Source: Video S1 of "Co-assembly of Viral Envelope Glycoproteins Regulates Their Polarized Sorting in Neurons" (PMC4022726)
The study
The authors express the fusion (NiV-F) and attachment (NiV-G) glycoproteins of Nipah virus, alone or together, in cultured rat hippocampal neurons and examine where each protein goes in the cell and what controls this.

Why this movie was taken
To follow the tagged glycoproteins live in axons. Neurons were transfected on day 5 in culture and imaged on day 10 by spinning-disk confocal microscopy. Three blocks show straightened axon segments: top, NiV-F-GFP with mCherry-tubulin; middle, NiV-G-mCherry with free GFP; bottom, NiV-F-GFP with NiV-G-mCherry. mCherry-tubulin and GFP mark the neuron's processes. In each block the upper two strips are single channels in inverted grayscale (dark = signal) and the third is the merge (GFP green, mCherry red, overlap yellow). The soma is to the left; anterograde movement is left to right, retrograde right to left. Frames every 0.5 s for 60 s, labelled 5X real time; no clock is printed, and the file may repeat the recording. Scale bar 10 µm.

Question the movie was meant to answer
How is each glycoprotein distributed and how does it move in axons when expressed alone or with the other?

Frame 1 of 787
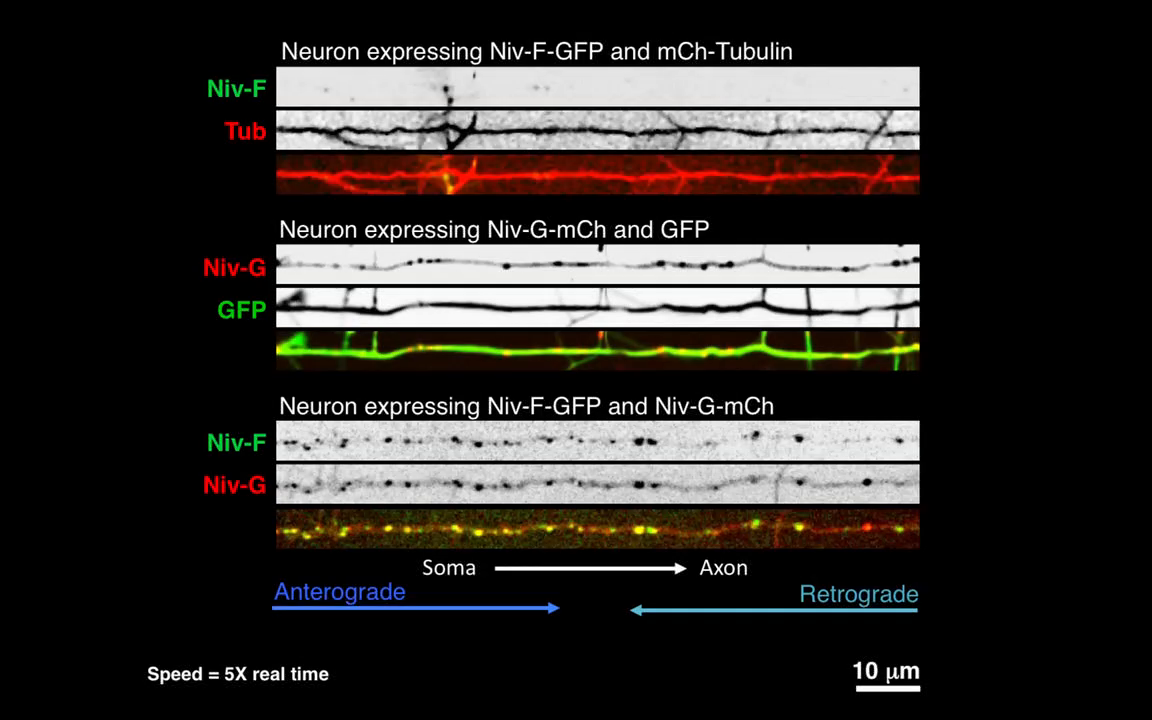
An axon makes almost no membrane protein of its own, so glycoproteins such as NiV-F and NiV-G are made in the soma, pass through the Golgi and must be sorted into carriers that enter the axon. In axons generally, microtubules point their plus ends outward; kinesins haul carriers away from the soma and dynein brings endosomes and other cargo back. The experiment asks whether each viral protein can enter this traffic alone, and whether one changes the other's route.

At the start, NiV-F expressed alone is nearly absent from an axon whose tubulin shows it to be continuous; its few strong spots lie where other neurites cross, possibly dendrites. NiV-G alone does occupy the axon, as discrete puncta over a fainter continuous signal, probably carriers or endosomes plus protein in the surface membrane. Free GFP fills the same axon smoothly, so the puncta are not simply swellings.

With both expressed, NiV-F appears along the axon in puncta that mostly also contain NiV-G, although one distal punctum is mainly NiV-G. This suggests that NiV-G helps bring NiV-F into the axon, probably in shared carriers. A single frame cannot show which puncta move, or in which direction.

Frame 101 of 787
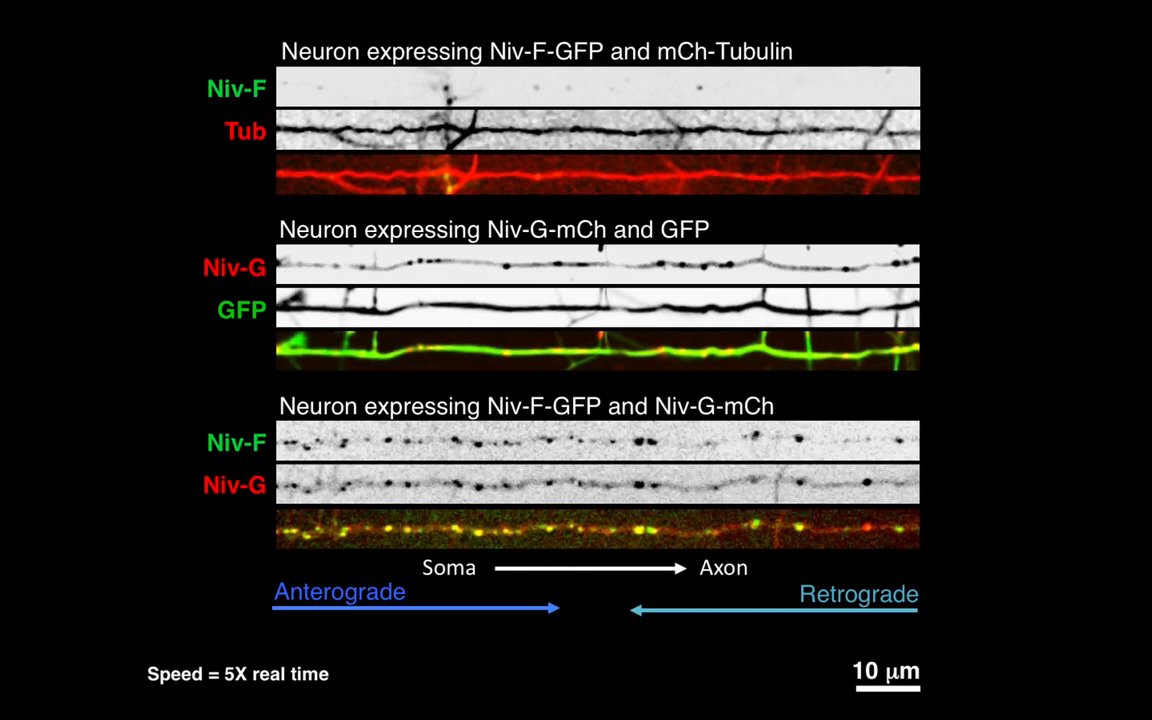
NiV-F alone is not excluded from the axon: one carrier bearing it is now running home. A small spot enters at the distal end around frame 47 and moves steadily toward the soma without a long pause, reaching the distal half of the segment, about 34 µm on, by frame 101. If this block's 60 s fills about a third of the movie, that is nearly 3 µm/s. It is fast, but within the range reported for dynein-driven endosomes carrying nerve growth factor (up to 5.6 µm/s, reviewed in PMC6385319). Retrieval of NiV-F from the surface farther out is a probable source, though the movie does not identify the compartment.

The rest of this sparse NiV-F behaves differently. One weak spot beyond the crossing neurites holds its place, its neighbour begins to creep outward, and a faint one nearer the soma creeps homeward, all far slower than the runner.

The NiV-G-alone and coexpressing axons are unchanged down to their background grain. These blocks appear to be held still, so they say nothing yet about whether NiV-G moves or stays.

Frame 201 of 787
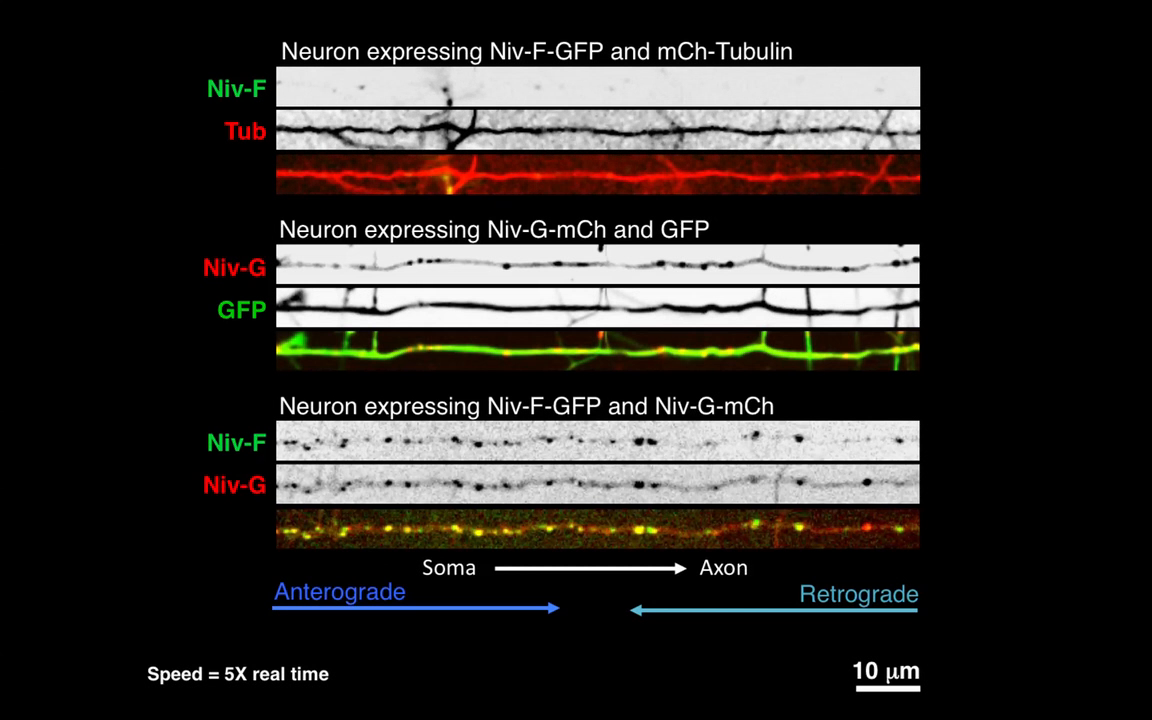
NiV-F alone travels through the axon mainly in rare, fast homebound carriers. The spot on the distal half continues toward the soma, passes the crossing neurites and lies in the soma-proximal stretch by frame 201. It covers about 53 µm at roughly 2.4 µm/s by the same timing, so the new soma-side spot is the same carrier, not a different one. A second, fainter carrier enters at the distal end around frame 190 and heads the same way. Sustained runs in one direction point to dynein rather than drift along the membrane.

Not all this NiV-F runs. One weak spot beyond the crossing neurites holds its place, while its neighbour creeps outward by some 7 µm, far below the pace of fast transport, and a faint one near the soma creeps homeward. So a little NiV-F is held or shuffled in the axon, but the signal stays sparse throughout. The strong spots on the crossing neurites persist, so bleaching or loss of focus does not explain this.

The other two blocks remain held still.

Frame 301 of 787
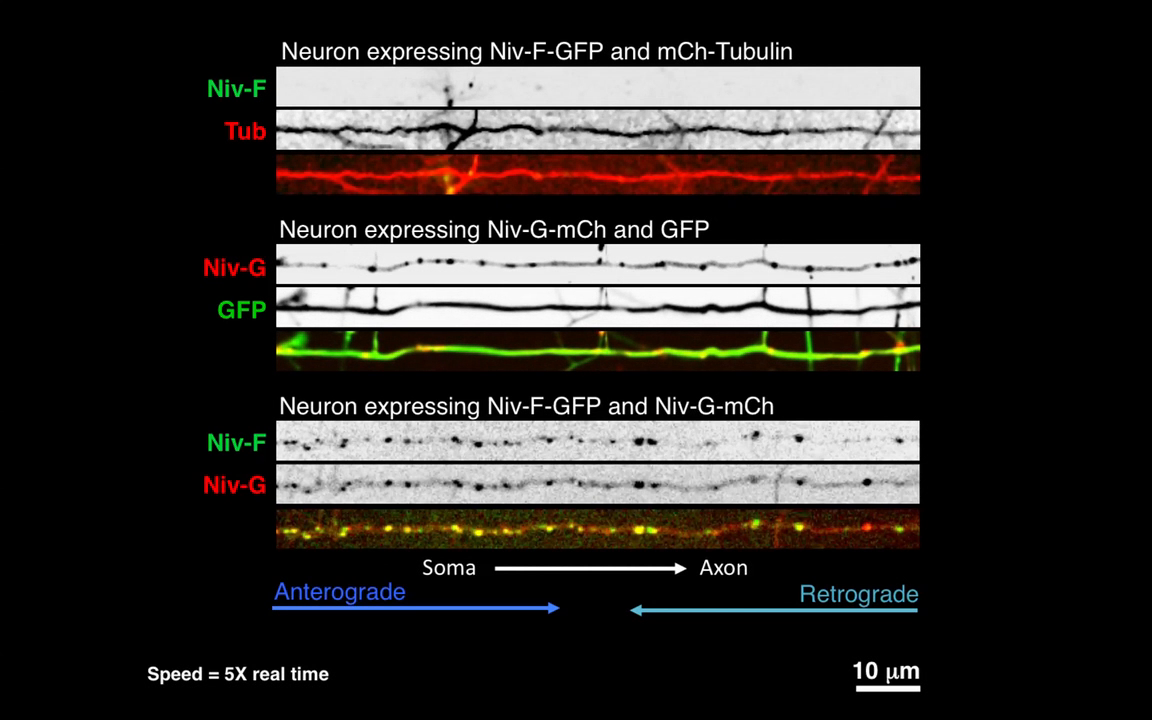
NiV-G alone is now clearly travelling through the axon in motor-driven carriers, and in both directions. Its block starts to play around frame 281. Within about 4 s its puncta rearrange while the free GFP outlining the same axon stays put, so the carriers move rather than the axon. A bright punctum at the bend near the soma-side neurite shifts about 4 µm toward the soma at a little over 1 µm/s, and several in the soma-side half do the same, consistent with dynein hauling endosomes homeward. In the distal third, another runs some 10 µm outward at about 2.4 µm/s, a pace typical of fast kinesins. Several puncta hold their places throughout, so part of the pool is paused.

NiV-F alone ends its recording with the same sparse, homebound traffic: the first carrier leaves through the soma end, and the second runs about 55 µm somaward at roughly 3.5 µm/s by frame 271. A new spot appears on the crossing neurite, probably not in this axon. The coexpressing block is still held.

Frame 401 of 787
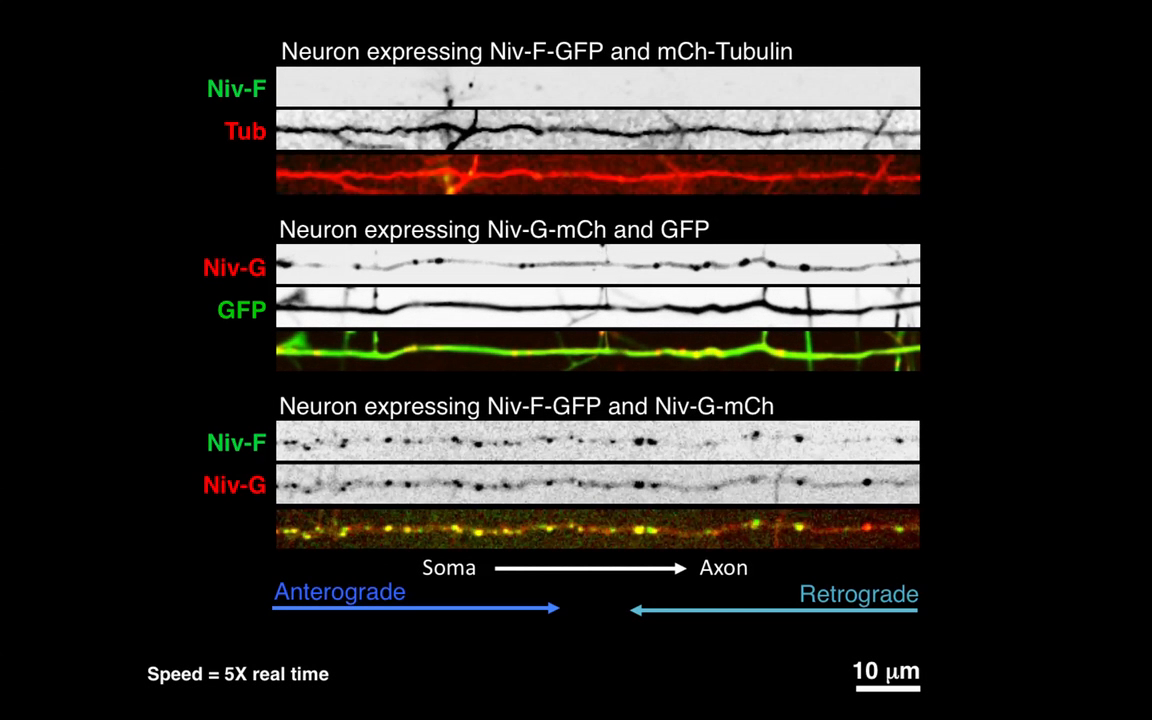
NiV-G alone is being carried mostly toward the soma, in a stop-and-go stream, with a thinner outward traffic running through it. One bright punctum passes the mid-axon crossing neurite and covers about 30 µm homeward with brief slow-downs, averaging 1.4 µm/s. Behind it, others follow at about 1.5 µm/s, typical of dynein, while one on the distal half pauses for several seconds between short steps. The distal end, crowded with puncta before, is now nearly clear, which supports net return rather than back-and-forth jiggling. The homebound carriers are probably endosomes holding NiV-G retrieved from the axon surface, though the movie does not identify them.

Outbound carriers are smaller, fainter and faster. One reaches the distal branch region, another covers about 9 µm on the soma side of the crossing neurite, and a third runs 18 µm across the distal half, at roughly 2.5 to 3.5 µm/s. That suits new secretory vesicles on a fast kinesin.

Four or five puncta hold the same places for the whole interval, so they are truly stationary. The other two blocks are held still, so they add nothing about cotransport.

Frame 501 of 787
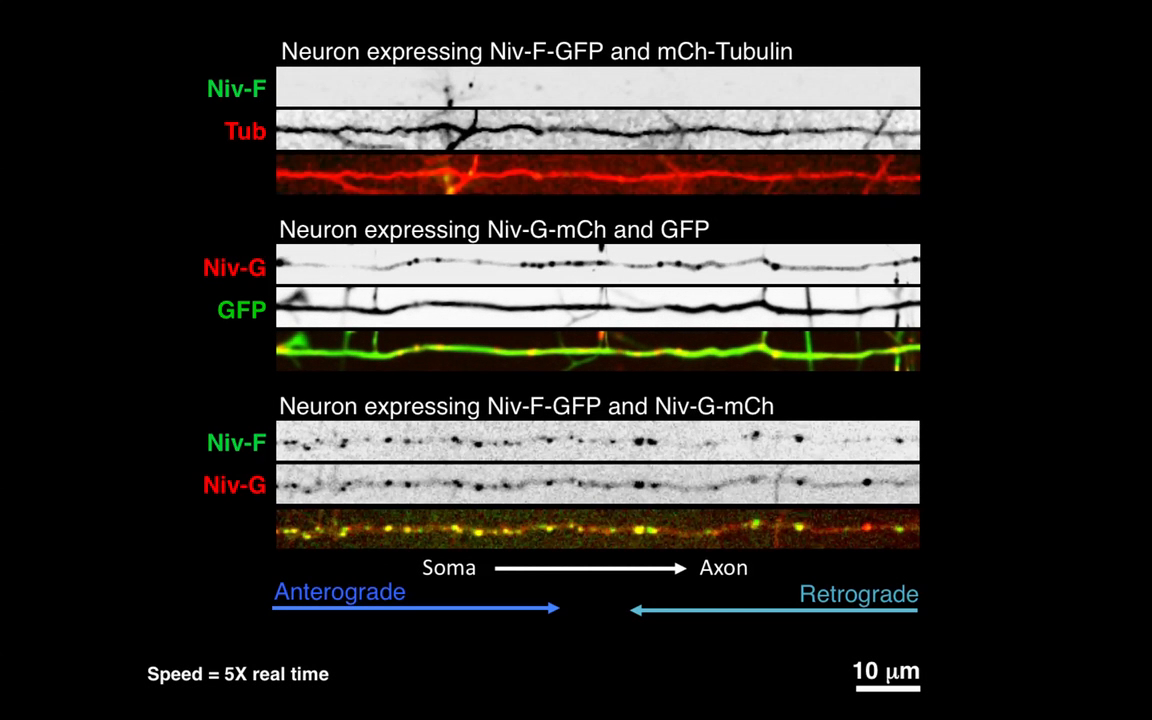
NiV-G alone is now streaming toward the soma as a loose convoy of carriers. Puncta bunch in the wavy distal stretch, then pass the mid-axon crossing neurite over a few successive moments. By the end, a string of five or six lies on its soma side, where only a pair sat before. The group advances about 20 µm at roughly 1.4 µm/s, consistent with dynein. Bunching probably reflects a shared pause or slow carriers holding up others, followed by release.

Supply continues: a single carrier enters at the distal end and runs some 34 µm homeward at 2 µm/s, overtaking the slower one at the distal branch point. The soma-proximal stretch loses a punctum homeward.

Not everything runs homeward. At the distal branch point a large punctum slows, halts for several seconds, then turns and moves about 4 µm outward. One carrier has reversed, as expected if kinesin and dynein ride on it together. Faint small carriers also run outward near the soma, about 10 µm each at roughly 3 µm/s.

The other two blocks remain held, leaving cotransport untested.

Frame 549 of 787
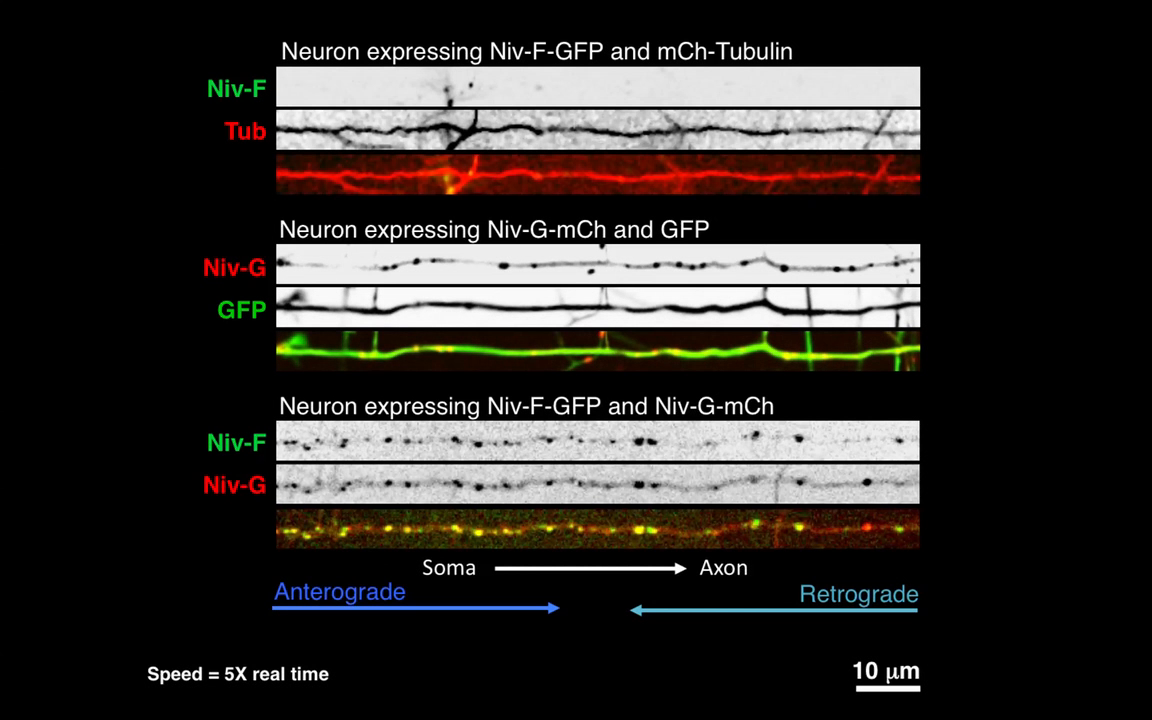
NiV-G's convoy is breaking up, as expected if each carrier is driven by its own motors and pauses independently. Its members part in both directions. The leader runs about 14 µm homeward at over 2 µm/s. Several close up on a paused punctum and seem to merge or overlap, from which one large punctum creeps on somaward. At least two others instead move outward past the crossing neurite, and one outward carrier beyond it covers 10 µm at about 2.5 µm/s. So the string was not one homebound cargo train. A pair farther ahead reaches the soma-side neurite.

Traffic is being replenished from behind: two bright puncta enter the distal segment that was nearly empty, moving homeward at a little over 1 µm/s. The large punctum at the distal branch point barely moves.

At the mid-axon crossing, a NiV-G punctum stops on a thin side process just after one leaves the crossing neurite on the other side of the axon. It most likely passed across the axon within that neurite rather than leaving the axon. The other blocks remain held.

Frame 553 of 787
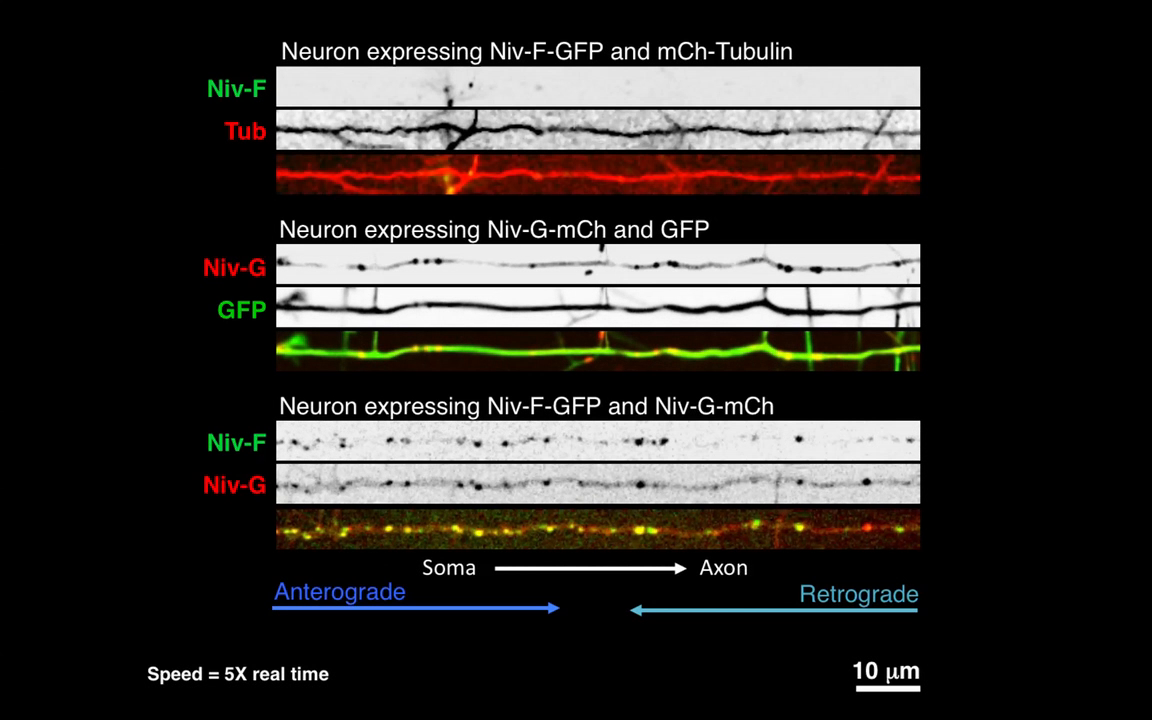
NiV-F and NiV-G begin their shared recording with most puncta still paired and in place, and with a first hint of joint movement. As the coexpressing block starts to update, the distal punctum containing both proteins does not vanish but shows up about 1 µm farther out in both channels. At the mid-axon doublet, NiV-G dims at the distal member while NiV-F shows an added spot about 2 µm beyond it. These two strips may not show the same instant, so that mismatch need not mean separation. The mainly NiV-G punctum still has little NiV-F, so sharing is not obligatory. The merge is still held, so direction and speed stay open.

The NiV-G-alone axon jumps to its last image, which its merge had been approaching several seconds ahead. Across that gap the large remnant of the convoy has gone from its place and a punctum stands about 10 µm nearer the soma, behind two others, forming a trio. The pair at the soma-side neurite gives way to a single punctum about 4 µm farther homeward. The convoy's break-up is therefore real and still under way. The punctum on the side process barely moves.

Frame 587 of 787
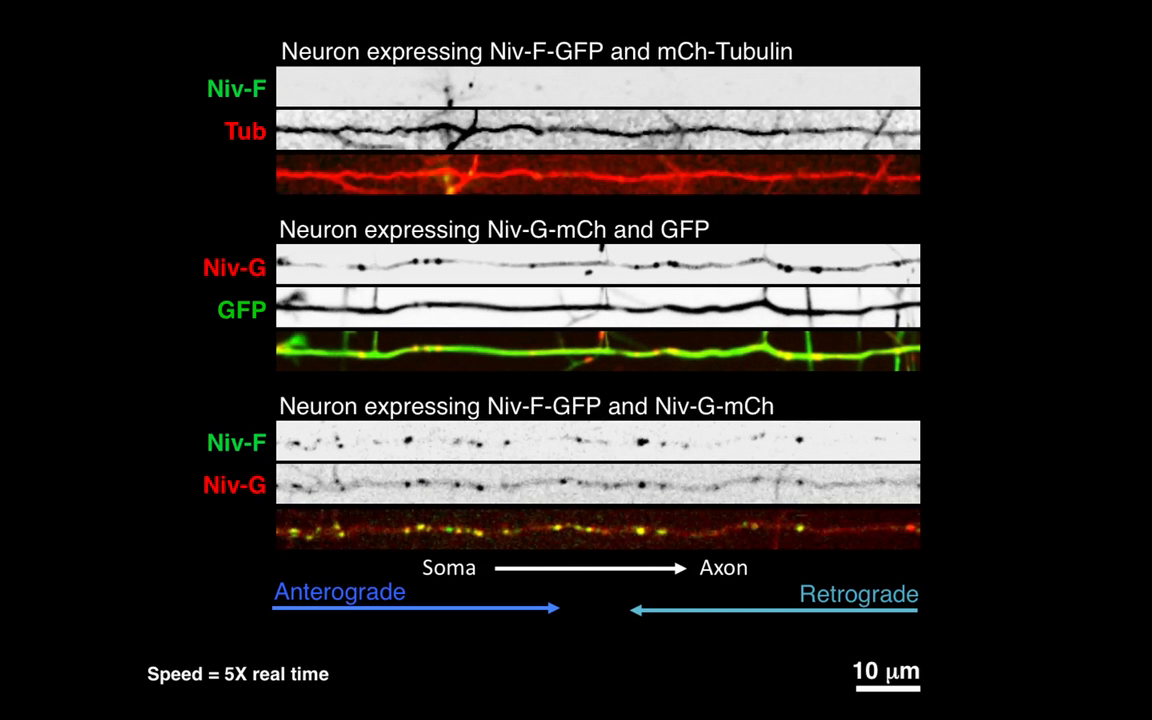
NiV-F and NiV-G now share carriers that move along the axon, the first direct sign here of cotransport. Midway between the soma end and the large stationary doublet, a punctum containing both proteins creeps about 3 µm outward. Closer to the soma, another shared punctum advances about 5 µm and pauses, then starts back toward the soma. A fainter shared one runs some 10 µm outward to the large mid-axon punctum at about 2 µm/s. These halting advances and the turn suggest kinesin-driven carriers that pause often, or opposing motors on one carrier.

Traffic is not all outward: a small carrier rich in NiV-F runs homeward through the soma-side half, about 17 µm at over 3 µm/s. The distal, mainly NiV-G carrier waits, then runs outward at about 1.7 µm/s and leaves the segment, so NiV-G can also travel without much NiV-F. The NiV-F strip runs about 1.5 s ahead of the NiV-G strip, so a moving shared carrier looks split between them; in the merge it is joined.

Several shared puncta, including the large mid-axon one and a distal one, hold their places while neighbours move, so part of this pool really is paused. The other axons remain held.

